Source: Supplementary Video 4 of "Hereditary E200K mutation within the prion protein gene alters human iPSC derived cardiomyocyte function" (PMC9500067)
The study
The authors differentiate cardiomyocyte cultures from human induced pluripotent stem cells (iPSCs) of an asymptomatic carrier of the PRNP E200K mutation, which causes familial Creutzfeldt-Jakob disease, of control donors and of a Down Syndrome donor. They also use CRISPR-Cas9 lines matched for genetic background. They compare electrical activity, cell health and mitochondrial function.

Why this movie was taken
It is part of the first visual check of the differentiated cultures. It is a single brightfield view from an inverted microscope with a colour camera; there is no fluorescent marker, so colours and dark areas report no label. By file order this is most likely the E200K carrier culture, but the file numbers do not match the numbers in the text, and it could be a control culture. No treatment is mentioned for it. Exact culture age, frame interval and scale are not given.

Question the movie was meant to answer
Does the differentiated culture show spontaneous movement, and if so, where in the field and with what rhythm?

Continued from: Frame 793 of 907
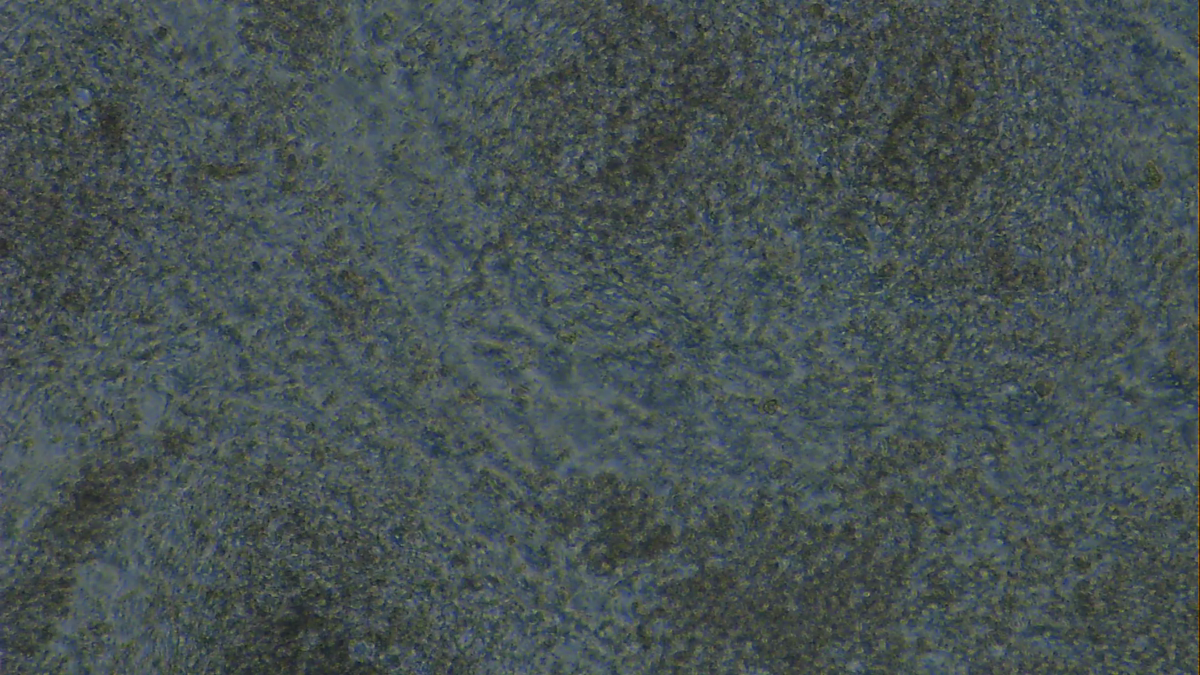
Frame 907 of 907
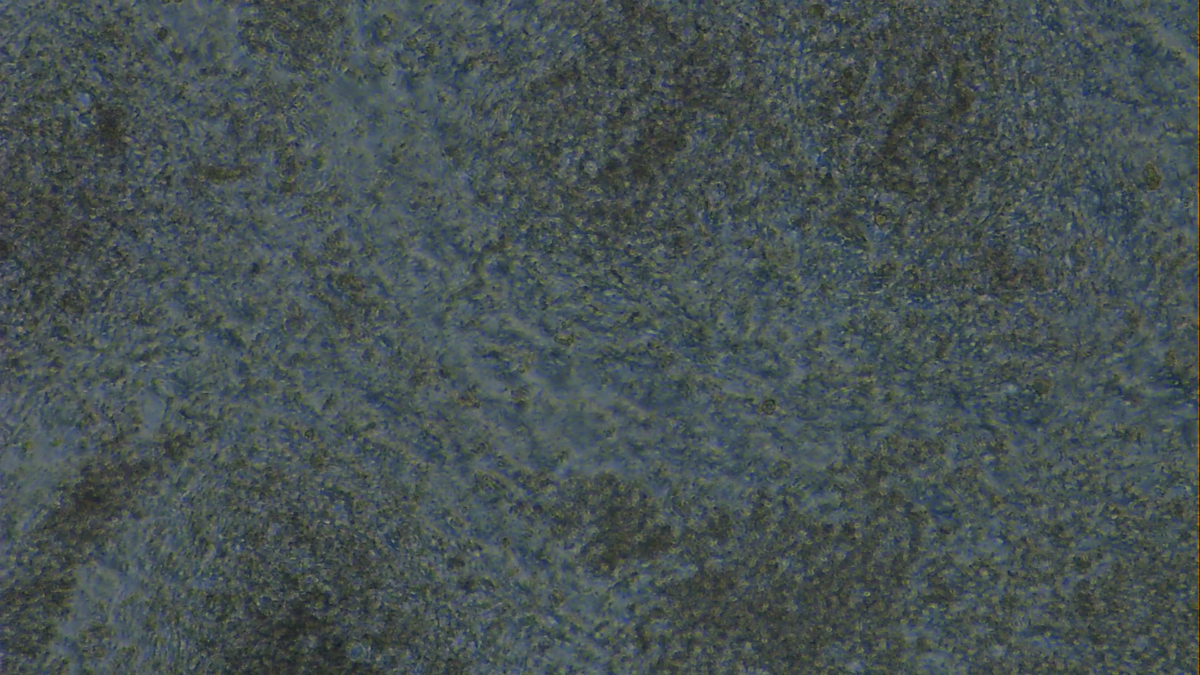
The cardiomyocytes complete another spontaneous beat, relax, and have begun the next one when the movie ends. At frame 871 the sheet is not at rest: cells at the lower mound's edge are already pulled toward it, and those at the edge of the larger upper mound, with the slender curved structure beside it, are tugged the same way. At 875–880 they swing toward the upper mound, by 885 they are partly back and by 889–893 almost home. The sheet then rests until about 903, when the lower mound pulls again, clearly by 905–907, with the upper response only just starting.

The sheet is thus noticeably displaced for a little over half of each cycle and near rest for the remainder, when cross-bridges are probably largely detached and pacemaker currents carry the membrane back to threshold. This last onset comes 36 frames after the previous one, so the rhythm has held to the end.

The culture therefore beats spontaneously and regularly, with the lower mound shortening first and the tissue in and between the upper mounds about four frames later. Its layout is intact, but neither beats per minute nor any E200K effect can be read here.

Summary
The iPSC-derived culture forms a dense, attached sheet in which cardiomyocytes contract spontaneously and pull passive neighbours along. From work on other cells, pacemaker currents probably trigger calcium release and myosin-driven shortening. Calcium removal and elastic recoil then return the sheet to rest.

The movie opens in what is probably the tail of a relaxation, and the cells were still until about frame 14. By frame 19 the sheet had moved toward the large lower mound, and by frames 23–27 cells from several sides had converged on the paired upper mounds, dragging the lower side past its resting place. It was settling by frame 37. The same two-step beat then repeated to the end: 25 complete beats and the start of a 26th near frame 903. The sheet was noticeably displaced for a little over half of each cycle.

Beats began 35.5 frames apart on average, with a scatter of about 0.3 frame and no missed or extra beat. The resting layout hardly changed, apart from a slow uniform slide of the whole field, most likely the dish or stage. The average displacement fell by only about 4%, so I see no detachment and little sign of fatigue.

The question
The movie answers the question largely. Spontaneous movement is clear in every cycle. The rhythm is regular throughout, but no frame interval is given. If capture and playback were 25–30 frames per second, the rate would be about 42–51 beats per minute.

Location is clearer than rhythm in absolute time. Tissue is compressed by about 3% in area at the large lower mound, then by about 5% in and between the paired upper mounds, so these are the likely contracting regions. The tract between them is mainly stretched and dragged, and the compact lower clump barely moves. A mound at the edge of the field near the lower mound's side also seems to shorten early. Motion cannot locate the pacemaker, and nothing here tests E200K.

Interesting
The upper region follows the lower by 4.0 frames in all 25 complete beats, varying by only about a tenth of a frame. I am confident of the order, not of the cause. Conduction between the regions or two coupled pacemakers could explain it, and mechanical coupling is possible, since separate iPSC-cardiomyocyte spheroids have synchronised through a shared mechanical probe (PMC8313529). The mounds lie roughly 40 rounded-body widths apart. If those bodies are 10–15 micrometres wide and video ran at 25–30 frames per second, the apparent speed would be only a few millimetres per second, below the roughly 5 cm/s reported for stem cell-derived cardiomyocytes (PMC9031673). This is a guess, but would suggest weak coupling or a winding path. Voltage or calcium mapping, with blebbistatin to stop motion and then a gap-junction blocker, would test it.

The compact lower clump moves by less than a tenth of a body width while nearby cells move several times further. It may be non-muscle or dead tissue, or muscle that is firmly anchored. Calcium imaging followed by troponin T, vimentin and viability staining would distinguish these.

Recovery to half displacement comes about one frame later at the end than at the start. This could be slightly slower relaxation, but a small focus change could contribute. A longer recording at constant temperature and focus would tell.

The dark band that climbs along the kymograph is one small rounded body, not a sheet-wide change. It travels about four of its own widths away from the lower mound, jerks with each beat and slows late in the movie. It is probably a loose cell or debris carried by beating and medium flow, since crawling would be slow on a video timescale. Washing, or stopping contraction, would test this.

